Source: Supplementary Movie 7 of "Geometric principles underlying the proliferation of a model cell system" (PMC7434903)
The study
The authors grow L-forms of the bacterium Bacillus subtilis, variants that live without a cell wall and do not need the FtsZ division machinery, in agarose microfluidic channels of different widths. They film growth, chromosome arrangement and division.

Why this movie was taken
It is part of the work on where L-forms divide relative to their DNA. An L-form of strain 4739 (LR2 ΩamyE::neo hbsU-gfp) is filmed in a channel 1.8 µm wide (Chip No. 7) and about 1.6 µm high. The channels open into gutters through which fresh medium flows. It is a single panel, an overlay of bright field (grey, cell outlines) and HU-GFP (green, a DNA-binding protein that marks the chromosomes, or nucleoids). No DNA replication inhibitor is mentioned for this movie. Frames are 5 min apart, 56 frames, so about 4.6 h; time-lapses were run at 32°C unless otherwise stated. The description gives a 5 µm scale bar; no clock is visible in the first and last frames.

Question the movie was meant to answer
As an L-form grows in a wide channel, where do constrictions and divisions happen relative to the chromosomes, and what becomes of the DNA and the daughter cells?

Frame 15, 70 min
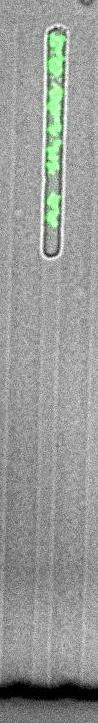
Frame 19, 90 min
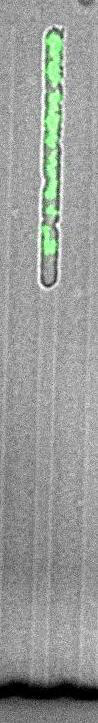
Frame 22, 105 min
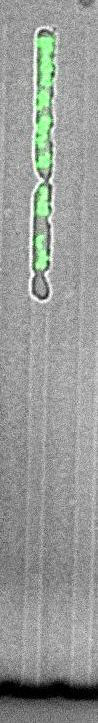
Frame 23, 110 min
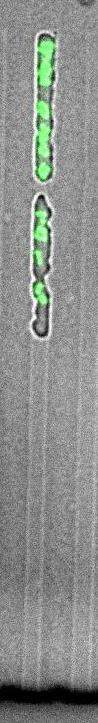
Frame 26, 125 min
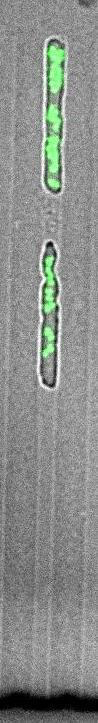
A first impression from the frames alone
A DNA-free cap holds a nearly constant length for about two hours. Seen: the HU-GFP-free tip lengthens until about 70 min. It then stays at roughly 3 to 4 µm in most frames to 185 min (my estimate from the contact sheets, using the 1.8 µm cell width), a little shorter at 115 and longer at 130 min. This holds while the cell lengthens, divides twice, slides many micrometres, folds and relaxes. A neck behind the cap at 105 min and a constriction at 175 min both failed to release it. The notes report the empty tip piecemeal but not that its size plateaus. Established: nucleoids can be held back from cell ends by crowding, ribosomes or other contents. Inference: a front simply left behind by elongation should vary with tip advance, so a plateau hints at a steady balance or at something occupying the tip, such as ribosome-rich cytoplasm, an aggregate or an internal vesicle.

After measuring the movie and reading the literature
DNA-free tip of wall-less bacterium stays same size
In one film of a growing wall-less bacterium, the DNA-free end grew to about 2.4 micrometres and then stayed near that for almost two hours, but this was clear in only one of four films measured, and nothing shows that a special mechanism sets the size.

The film follows one wall-less Bacillus subtilis growing down a 1.8 µm channel. The first reader noticed that the end nearest the gutter has no visible DNA and that this empty cap stops growing after about 70 min.

First, what could not be tested: there is no ribosome marker, membrane dye or unclipped fluorescence, so the cause remains open.

The plateau is real in this one lineage. The distance from membrane tip to DNA front rises from 0.8 µm at 35 min to 2.0 µm at 65 min. From 70 to 185 min it averages 2.45 µm (SD 0.32), with a slope of 0.03 µm/h and a 95% interval spanning zero. Four thresholds agree. The first estimate of 3-4 µm was too large (scale bar), and single frames reach 3.3 µm or fall to 1.85 µm. The mother's other end has almost no cap.

The suggested reading is weaker. The mother's tip slowed from 14 to 6 µm/h just when the cap stopped widening, so slower growth may explain much of the early plateau. Later, between 135 and 170 min, the daughter lengthens about 20% while the cap does not widen. That speaks against a purely passive front and for DNA spreading towards the tip, but it rests on eight noisy frames, and the daughter is also thinning at a neck.

The movie hides dim signal, but Fig. 4 prints the HU-GFP channel. It shows faint, even haze in the cap and no compact DNA. I infer ordinary cytoplasm with free HU-GFP; out-of-focus light is possible. A vesicle is unlikely.

Other cells disagree with a fixed cap. Of three further movies measured, one, Movie 8 at the same width, settles loosely near 2.0 µm. Movie 3 has almost no cap. In Movie 5 the cap widens tenfold, then DNA enters it. Those two channels have other widths, so they do not rule out a preferred length at 1.8 µm; two cells cannot establish one.

The paper shows the cap in Fig. 4 without comment in the passages I found. It plots nucleoid-edge-to-pole distance for single, non-replicating nucleoids, where it mainly rises with growth (Fig. 6b, Fig. S5c). In E. coli, polysomes gather at DNA-free poles and can redirect nucleoids. What remains new is a flat tip-to-DNA distance for two hours in one replicating L-form lineage: a small new case of known nucleoid positioning. Raw fluorescence from many 1.8 µm channels would decide whether a preferred length exists.

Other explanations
(1) Steady balance with polysome-rich cytoplasm giving a preferred cap length. For: flat at four thresholds; Movie 8 near 2.0 µm. Against: almost no cap at the mother's other end or in Movie 3, several-fold larger in Movie 5; Fig. 6b and S5c distances mainly rise with growth, though in non-replicating cells. Untested: no ribosome label. About 0.18.
(2) Passive front that only dilates or is left behind. For: 35-70 min. The mother at 70-105 min does not decide: about 0.4 µm expected, 0.1 µm seen, SD 0.3. Against: 135-170 min, modestly. About 0.1.
(3) Display artefact, nucleoid DNA hidden below the threshold. Against: only faint haze in Fig. 4; threshold changes move the mean by 0.4 µm. The panels may themselves be contrast-adjusted; the paper says some are enhanced. About 0.05.
(4) Vesicle or aggregate. Against: haze through the cap, no inner membrane seen in bright field, cap deforms like the rest. No membrane dye. About 0.02.

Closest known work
PMC7434903 (source, opened in passages): same strain and same quantity in Fig. 6b and S5c, but single non-replicating nucleoids, with the gap mainly rising.
PMC12187137 (opened in passages), nearest outside paper: E. coli polysomes gather in DNA-free regions such as poles, and polar build-up redirects nucleoids. Same kind of DNA-free pole; differs in organism, cell wall and in reporting no constant cap in the passages read.
PMC4488752 and PMC11205073 (search openings only): ribosome-nucleoid segregation and phase separation in E. coli.
Left as new: a tip-to-DNA distance that stays flat for about two hours in one replicating L-form lineage. Four searches found no report of this.

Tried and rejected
Hole-filling segmentation failed and was replaced by edge profiles along the axis. The first edge finder failed on early Movie 8 frames and gave negative gaps in some Movie 3 frames; Movie 3 is unreliable after about frame 55, so it supports only 'little or no cap'. Movie 8 was redone with a flattened background. Faint green in the movie is dominated by compression blocks and cannot show or exclude dim DNA; Fig. 4 was used instead. Movie 5 tip finding is unreliable from about frame 17.

